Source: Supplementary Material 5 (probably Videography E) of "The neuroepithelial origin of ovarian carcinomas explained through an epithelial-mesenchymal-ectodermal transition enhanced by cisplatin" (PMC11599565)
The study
The authors culture human ovarian carcinoma cells (SKOV3, OVCAR-3 and primary cells from patient ascites), with or without the platinum drug cisplatin, and examine their shape, gene expression and protein markers.

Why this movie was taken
It probably illustrates how ovarian carcinoma cells in culture behave when in contact with one another. This is unsure: it could instead be one of the movies of "twin" cells, the authors' name for distinctive dark cells seen in these cultures. It is a single field of transmitted-light imaging that looks like phase contrast, with no fluorescent marker, so colours report no molecule. The background tint differs between the first and last frames. The exact cell line and whether cisplatin was present are not stated for this file. No clock, frame interval or scale bar is given; of 1759 frames only about 298 are distinct, so many repeat.

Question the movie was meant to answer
What happens over time to the large rounded cell and the smaller rounded body joined to it, in their shape, contents and connection?

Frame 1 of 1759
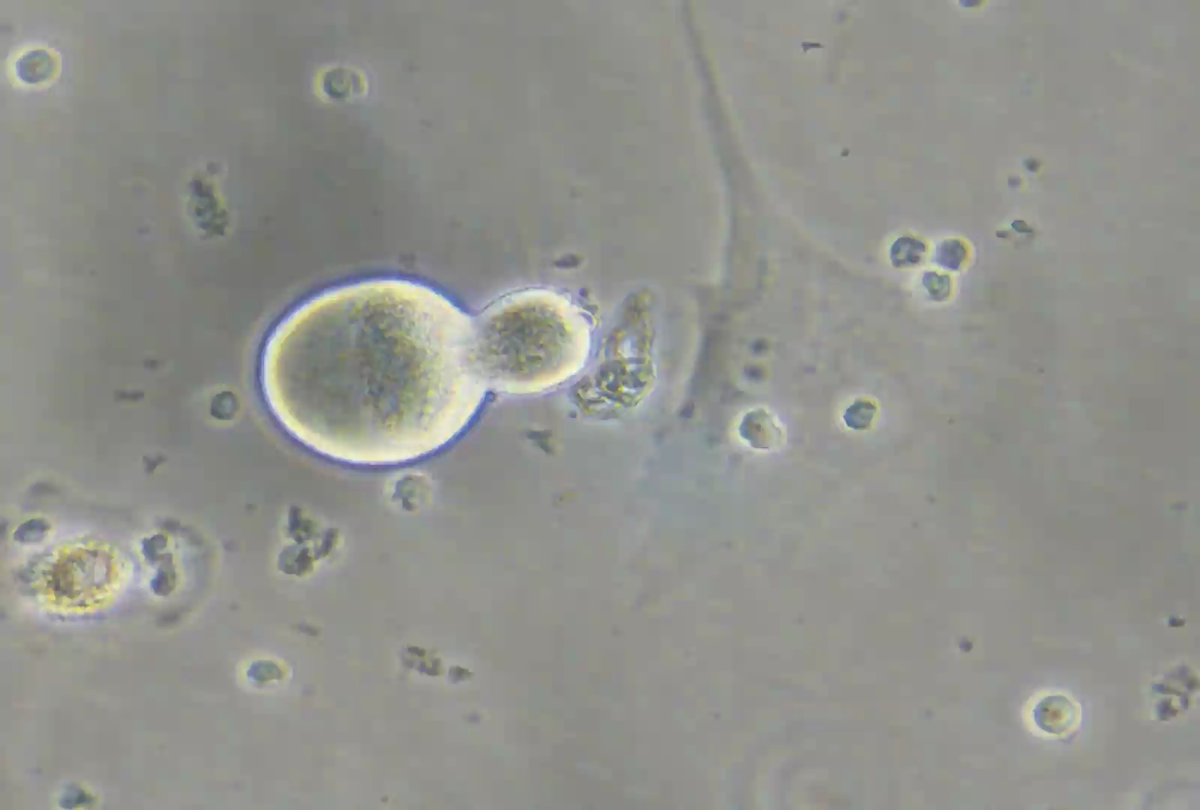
The system is a pair of joined ovarian carcinoma-type bodies, one large and one small, in a sparse culture. Adherent carcinoma cells normally spread by pulling on the substrate through integrin adhesions, while cortical actomyosin tension and internal pressure set the shape of a detached cell. Here both bodies have rounded up into smooth, thick, phase-bright domes, so surface tension is probably winning over adhesion. A very thin, spread cell with a long process lies nearby, showing that the surface still supports attachment.

The two bodies meet at a narrow neck with no clear dividing boundary, which suggests shared contents, though closely pressed membranes could look similar. In the large body, granular contents, probably organelles and vesicles, gather in a band on the side toward the neck and leave the far side clearer and perhaps swollen with fluid. The small body is granular almost throughout. No nucleus or cell border can be made out in either, so each could be one giant cell or a compact cluster: ascites carcinoma cells form smooth spheroids of many cells, some with a fluid-filled lumen (PMC8358442).

One still frame cannot separate unequal division, budding, fusion of cells, merging of clusters or a giant bleb with a constricted neck. Movement of granules through the neck, or its narrowing or widening, would help decide. The scattered small round bodies and granular clumps are probably blood cells, dying cells or their fragments, including the clump beside the small body.

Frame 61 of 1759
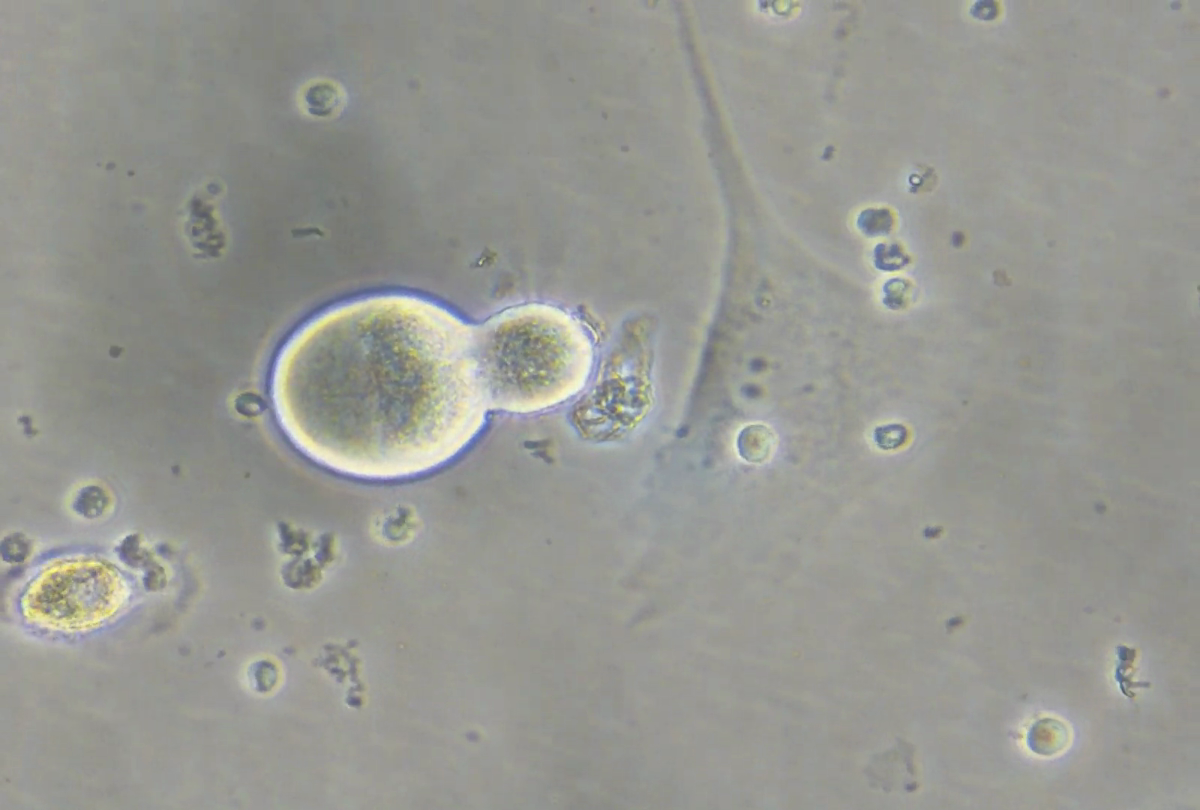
The joined pair holds its form over this interval. Both bodies stay smooth and bright-edged, and the neck remains open, with no steady narrowing as a contractile ring cutting the small body off would produce. Nor does it widen clearly, as expected if the two were rapidly merging. A stable outline suggests that cortical tension and internal pressure are roughly balanced. Granules in the large body shift modestly within their band, but none can be followed through the neck, so shared cytoplasm remains unproven.

The granular neighbouring cell changes more. It goes from a ragged, flattened body with a faint thin skirt to a compact, smooth-edged lens, and the skirt becomes harder to see. It is probably pulling in its lamella by actomyosin contraction and becoming thicker, though a focus change could add to the brighter edge.

The small round bodies shift separately, one up to the large body's edge, so they are loosely attached; crawling and drift cannot be told apart.

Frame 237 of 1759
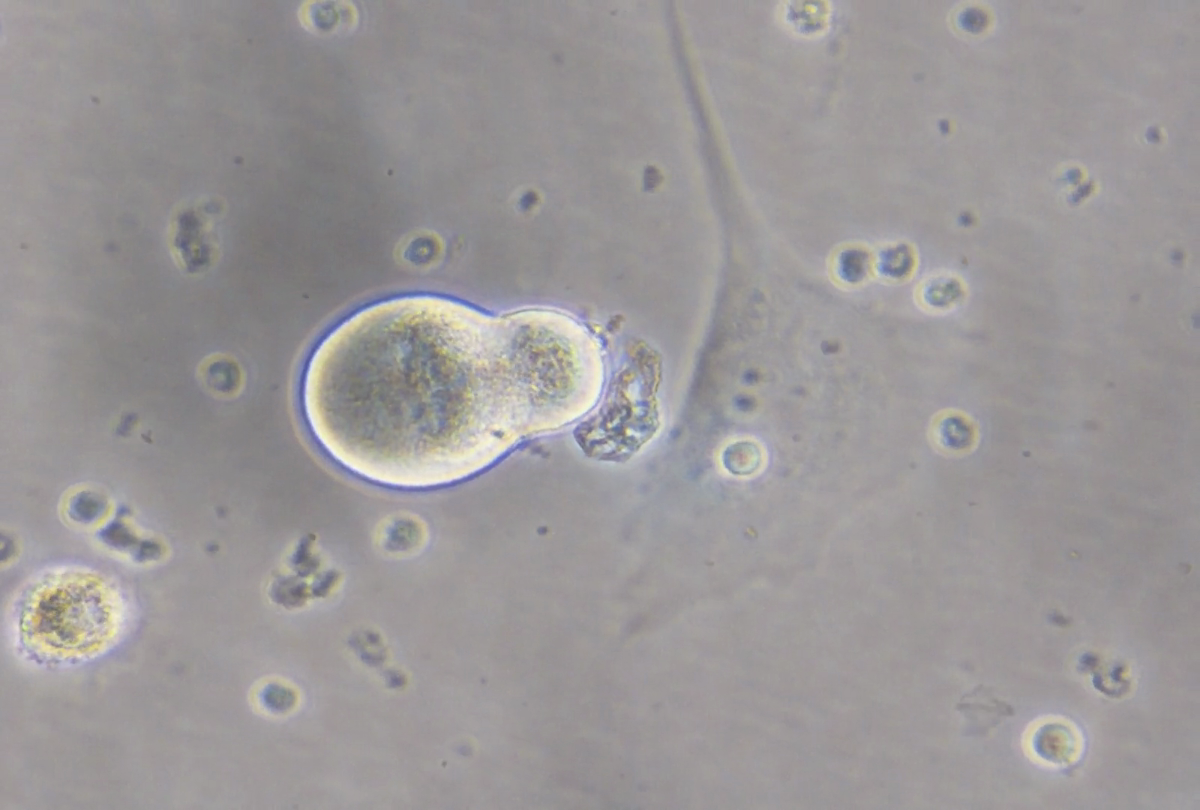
The two bodies are now coalescing. The neck widens steadily, from about half the large body's breadth to nearly two-thirds, and the notches on either side become shallow as the pair shortens slightly. This weakens the case for ongoing division or pinching off, and the apparent balance in the previous note did not last. Surface tension tends to round a shared outline once an opening is wide. The free end of the small body also flattens, its radius of curvature growing by about a quarter, while the large end hardly changes. The small body is therefore opening out into the shared outline; it does not visibly shrink as if emptied into the large one.

Later in the interval, fine granular streaks span the neck, and the small body's granular core becomes paler and less sharply bounded. The contents are therefore probably continuous, although no single granule can be tracked across and overlap of two thick domes remains possible. Fusion of two cells, coalescence of two small cell clusters, regression of a failed division and retraction of a large bleb all still fit.

The granular neighbour rounds further and gains a rough rim, perhaps retraction fibres or small blebs.

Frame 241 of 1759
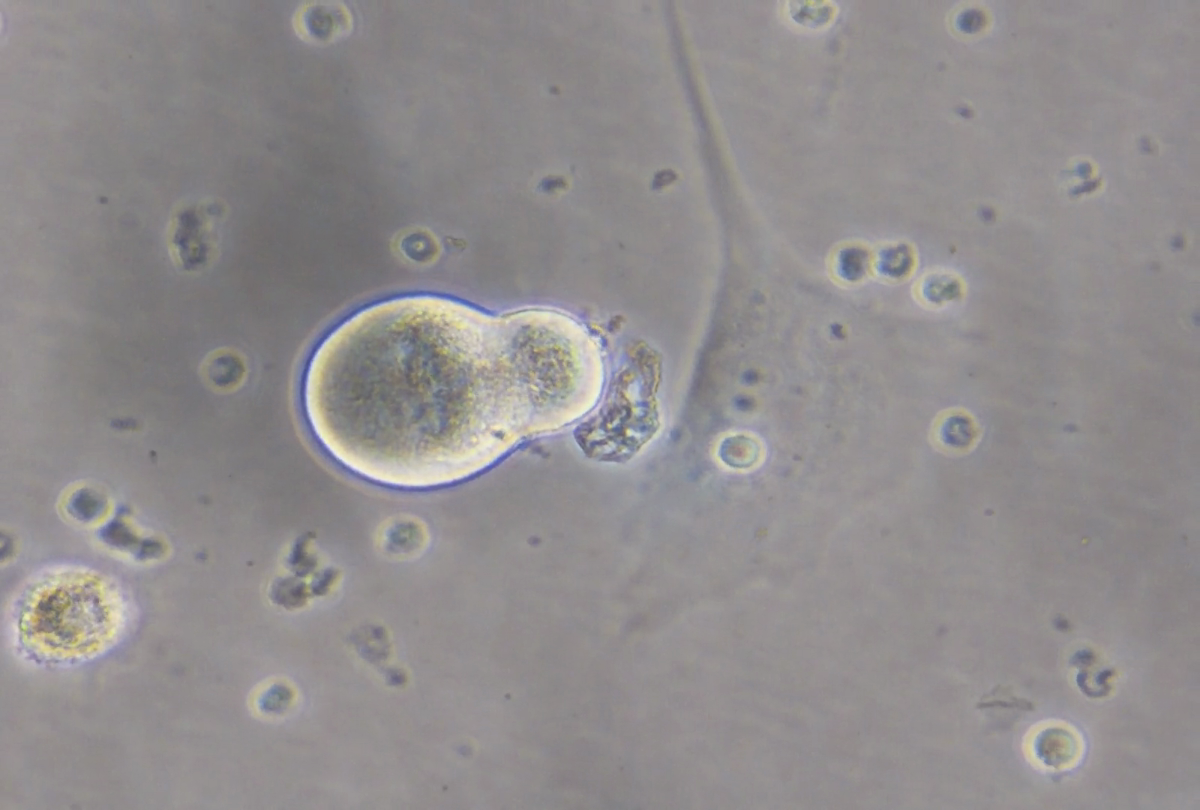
The joined pair does not visibly change over these few frames. The neck keeps its width, the notches on either side stay equally shallow, and the granules of both bodies hold their pattern, with none seen crossing. Coalescence is therefore slow on this timescale, as expected if a viscous cytoplasm and a tense actin cortex resist the change in shape. The stillness does not help separate cell fusion from a regressing division or a retracting bleb.

What moves is loose material outside the cells. Several tiny particles shift, many in roughly the same direction, while a thin flake and a curved fragment near the edge of the field change their apparent orientation. Gentle fluid flow plus Brownian motion probably explains this better than active crawling. The clump beside the small body stays in place, so it is probably stuck to that body or to the substrate. The granular neighbour also keeps its rounded form and rough rim.

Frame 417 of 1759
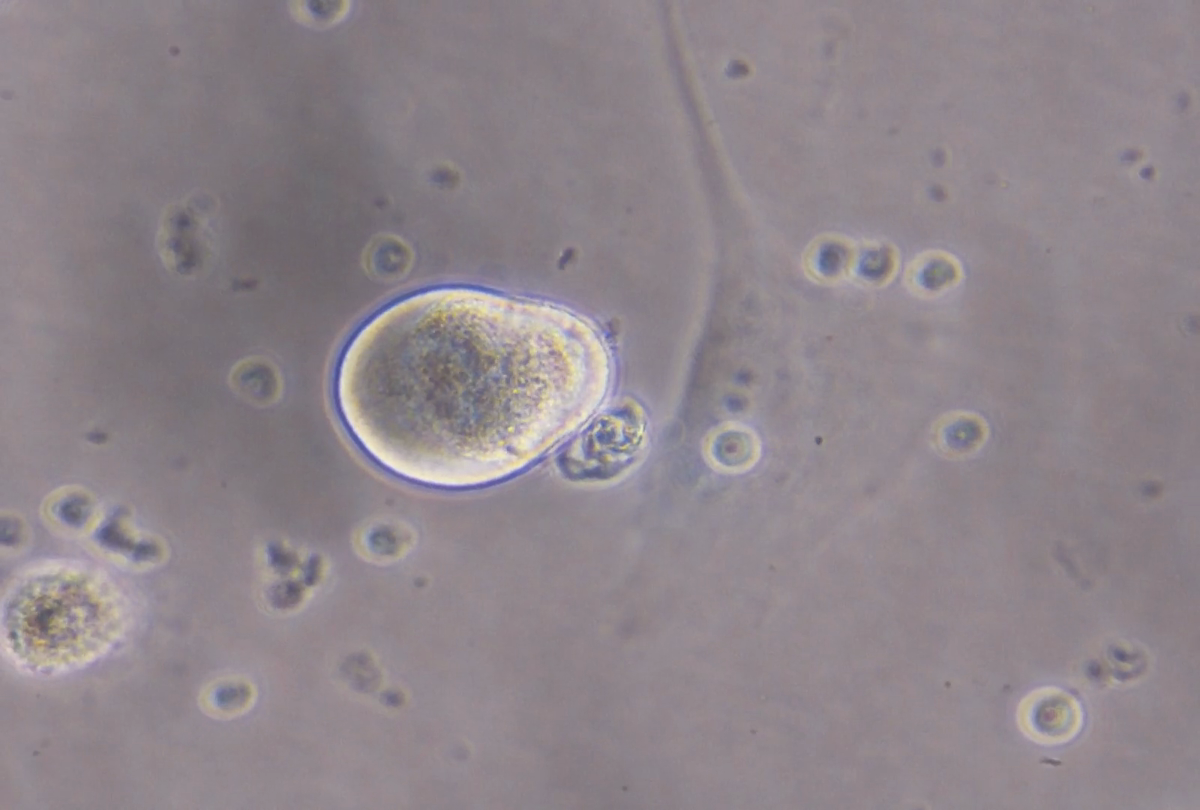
The two bodies have nearly become one: coalescence runs gradually through this interval, ending in a single egg-shaped outline. The pair shortens by about a tenth while the large end broadens slightly, as expected if cortical tension rounds a shared body without obvious loss of contents. The notch nearer the attached clump flattens first, while a faint shoulder remains opposite.

The paler band between the two granular cores fills in, leaving one continuous granular field. This strengthens the case for shared cytoplasm, probably with organelles mixing, though no granule can be tracked across. The small body's granular core also argues against a simple bleb, since blebs are usually poor in organelles. Fusion and a reversed division both still fit.

The small end keeps a clear margin with a second inner contour. This could be organelle-poor cortex or a membrane fold, but one body sliding over or being engulfed by the other could look similar. The clump stays attached but shifts along the flank and compacts, probably carried by the changing surface.

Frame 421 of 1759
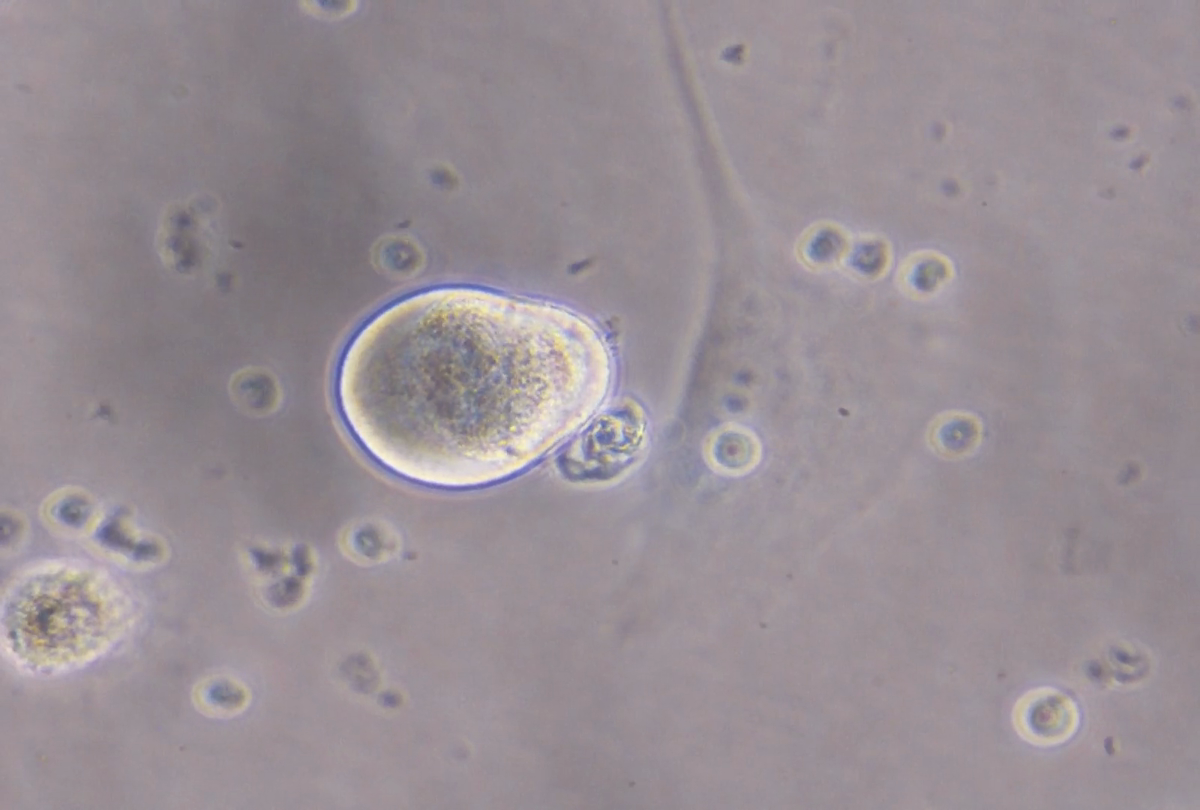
The merged body does not visibly change over these few frames. It keeps its egg-shaped outline, the faint shoulder opposite the attached clump and the second inner contour at the small end, and its granules hold their pattern. The final rounding is therefore slow on this timescale, as expected if little curvature difference remains to drive it against a stiff cortex and viscous contents. The pause does not separate cell fusion from a reversed division, or settle whether the inner contour is a membrane fold or overlap.

The small round bodies shift slightly, several in one direction but the one beside the merged body's edge the opposite way, so flow alone does not explain them; Brownian jostling or weak crawling may add to it. The body over the thin spread cell and the clump on the flank stay put, probably held by adhesion. The granular neighbour's hazy rim reaches slightly farther on the side facing the open substrate, perhaps a small protrusion, but the change is too slight to call respreading.

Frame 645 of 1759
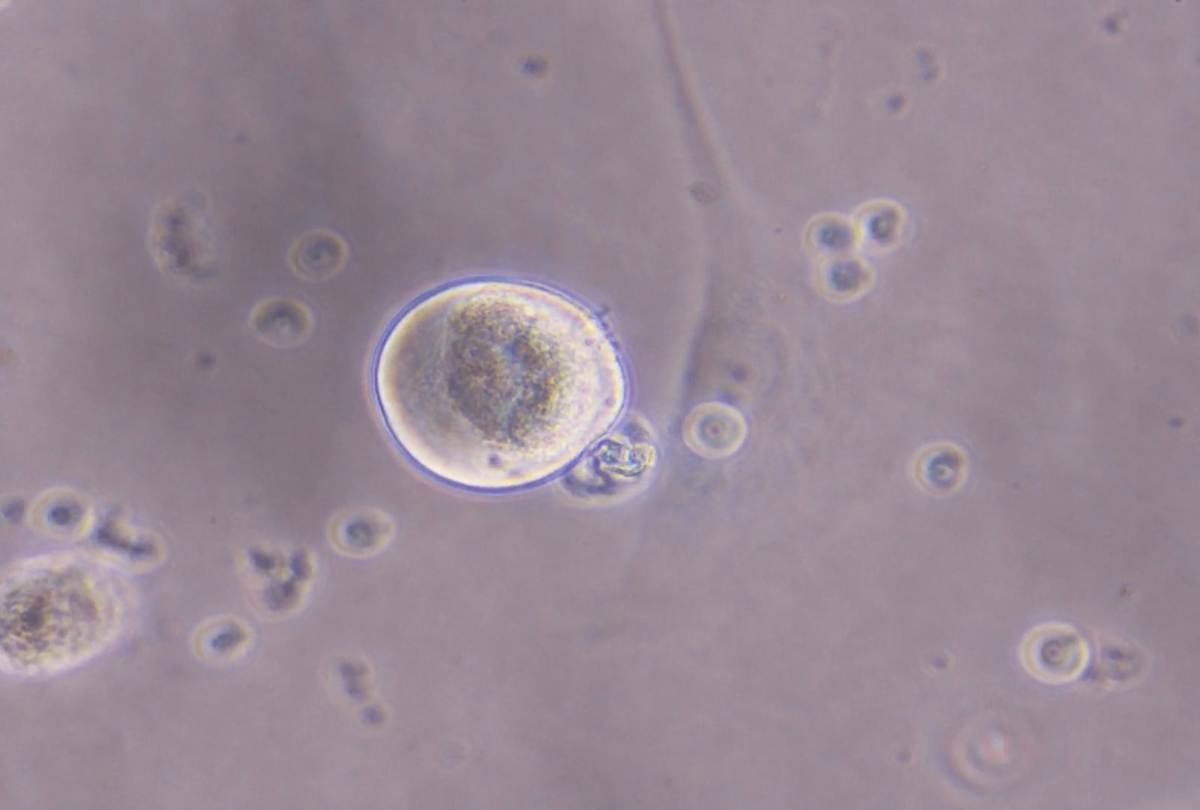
The merged body completes its smoothing: the last shoulder flattens in the first half of the interval, then change slows, leaving a smooth oval that is still about a fifth longer than broad. It shortens by roughly a tenth and broadens slightly, so its volume is probably about conserved, as expected if cortical tension reshapes a single body. It does not reach a circle, so tension is still working slowly or something such as adhesion or the packed contents resists it. The large end does most of the moving, drawing in toward the end beside the attached clump, perhaps because adhesion holds that end.

The contents reorganise too. Granules gather into a compact central mass with clear cytoplasm on both sides, possibly drawn together by the cytoskeleton, though rotation of the body could alter this view. A pale, irregular streak appears within the mass midway; it may be a gap between two incompletely mixed granule populations, and no nucleus is identifiable. The inner contour at the small end fades into a broad clear margin, which weakens lasting overlap but does not exclude engulfment. Cell fusion and reversed division remain unresolved.

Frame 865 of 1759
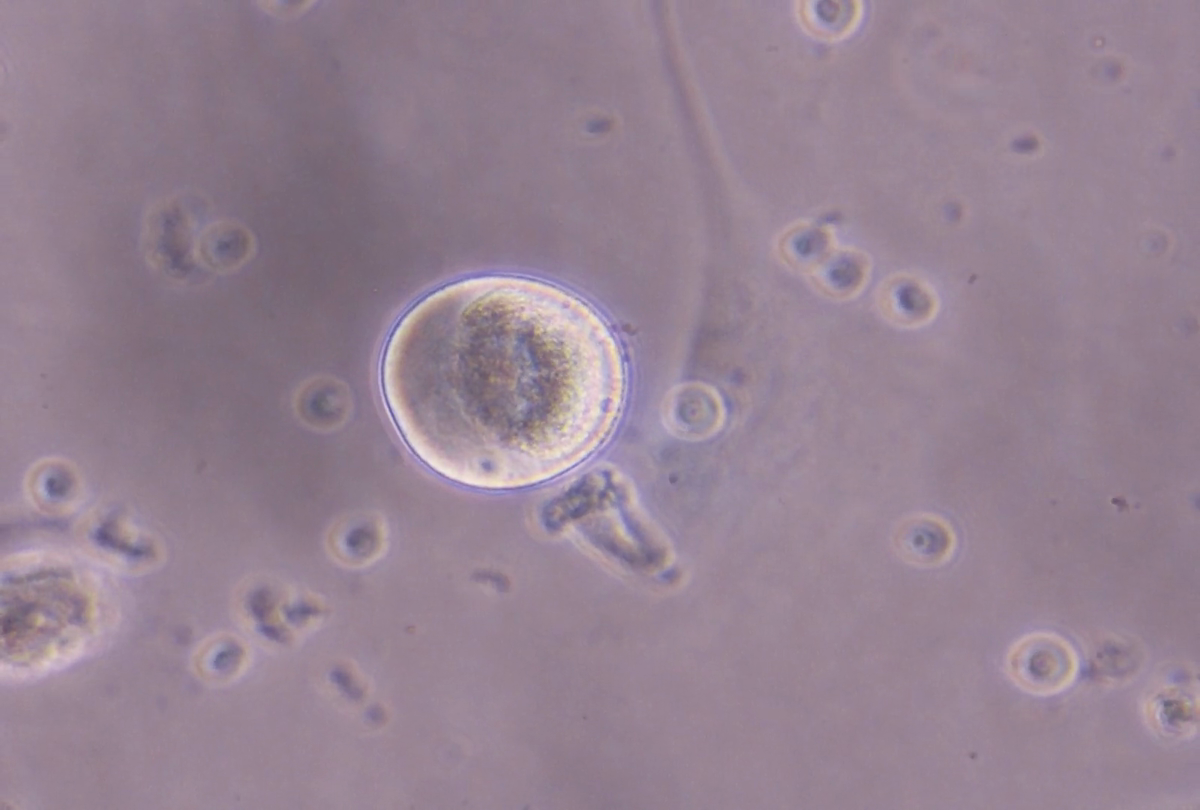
The merged body has settled into a nearly stable oval. Its long axis shortens only slightly, leaving it about an eighth longer than broad, and no neck or shoulder returns. Cortical tension alone would round it fully, so adhesion to the surface, the packed contents or a stiff cortex probably resists. Its interior stays uneven: a pale, irregular streak persists through the granular mass. Two granule populations may be mixing incompletely around a gap or an obscured nucleus. A thin curved boundary on the mass's clear side suggests organelles held within a membrane or cytoskeletal limit, so a retained internal partition, more than one cell inside the outline, or engulfment remains possible alongside fusion or reversed division.

The attached clump changes most. After slow shifts, it unfolds quickly midway, swings outward and then holds a long, tapered shape, with less contact with the merged body. It could be a living cell extending, or a folded membrane remnant released as adhesion weakens. Nearby small round bodies travel in opposite directions, which uniform flow cannot explain; some may be crawling.

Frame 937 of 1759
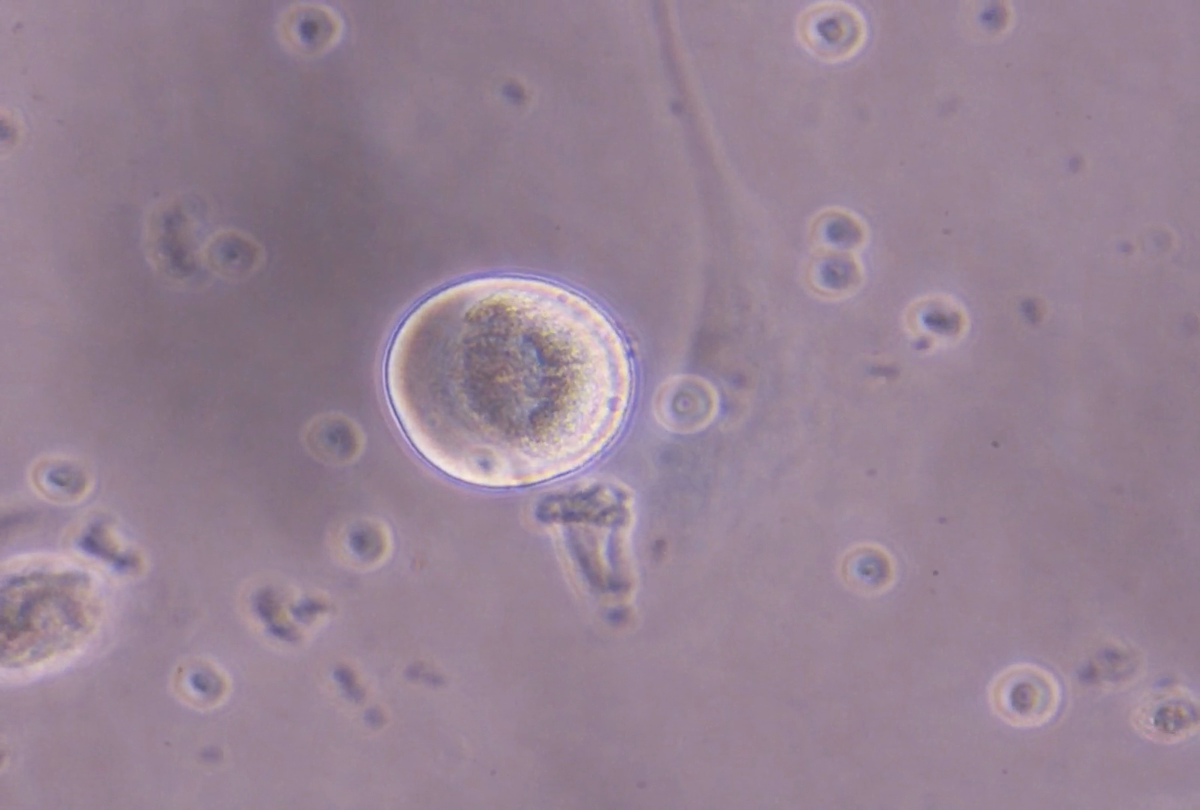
The merged body has reached a mechanical resting state: its rounded outline barely alters and no neck returns, consistent with cortical tension balancing internal pressure. It creeps slightly toward the thin spread cell, so adhesion probably holds it only loosely. The granular mass keeps its off-centre position and pale streak, suggesting that the cytoskeleton or an internal boundary restrains further mixing. A small round inclusion near the margin stays in place and looks more ring-like at the end, perhaps a vesicle or vacuole seen at a different focus. Fusion, reversed division and engulfment remain unresolved.

The tapered clump swings in uneven steps about its broad end, which stays beside the merged body while the narrow tip sweeps around. It largely keeps its form, so a tethered, fairly stiff remnant moved by fluid now seems likelier than an actively extending cell. Farther away, two small round bodies turn as a pair without separating, so they probably adhere to each other.

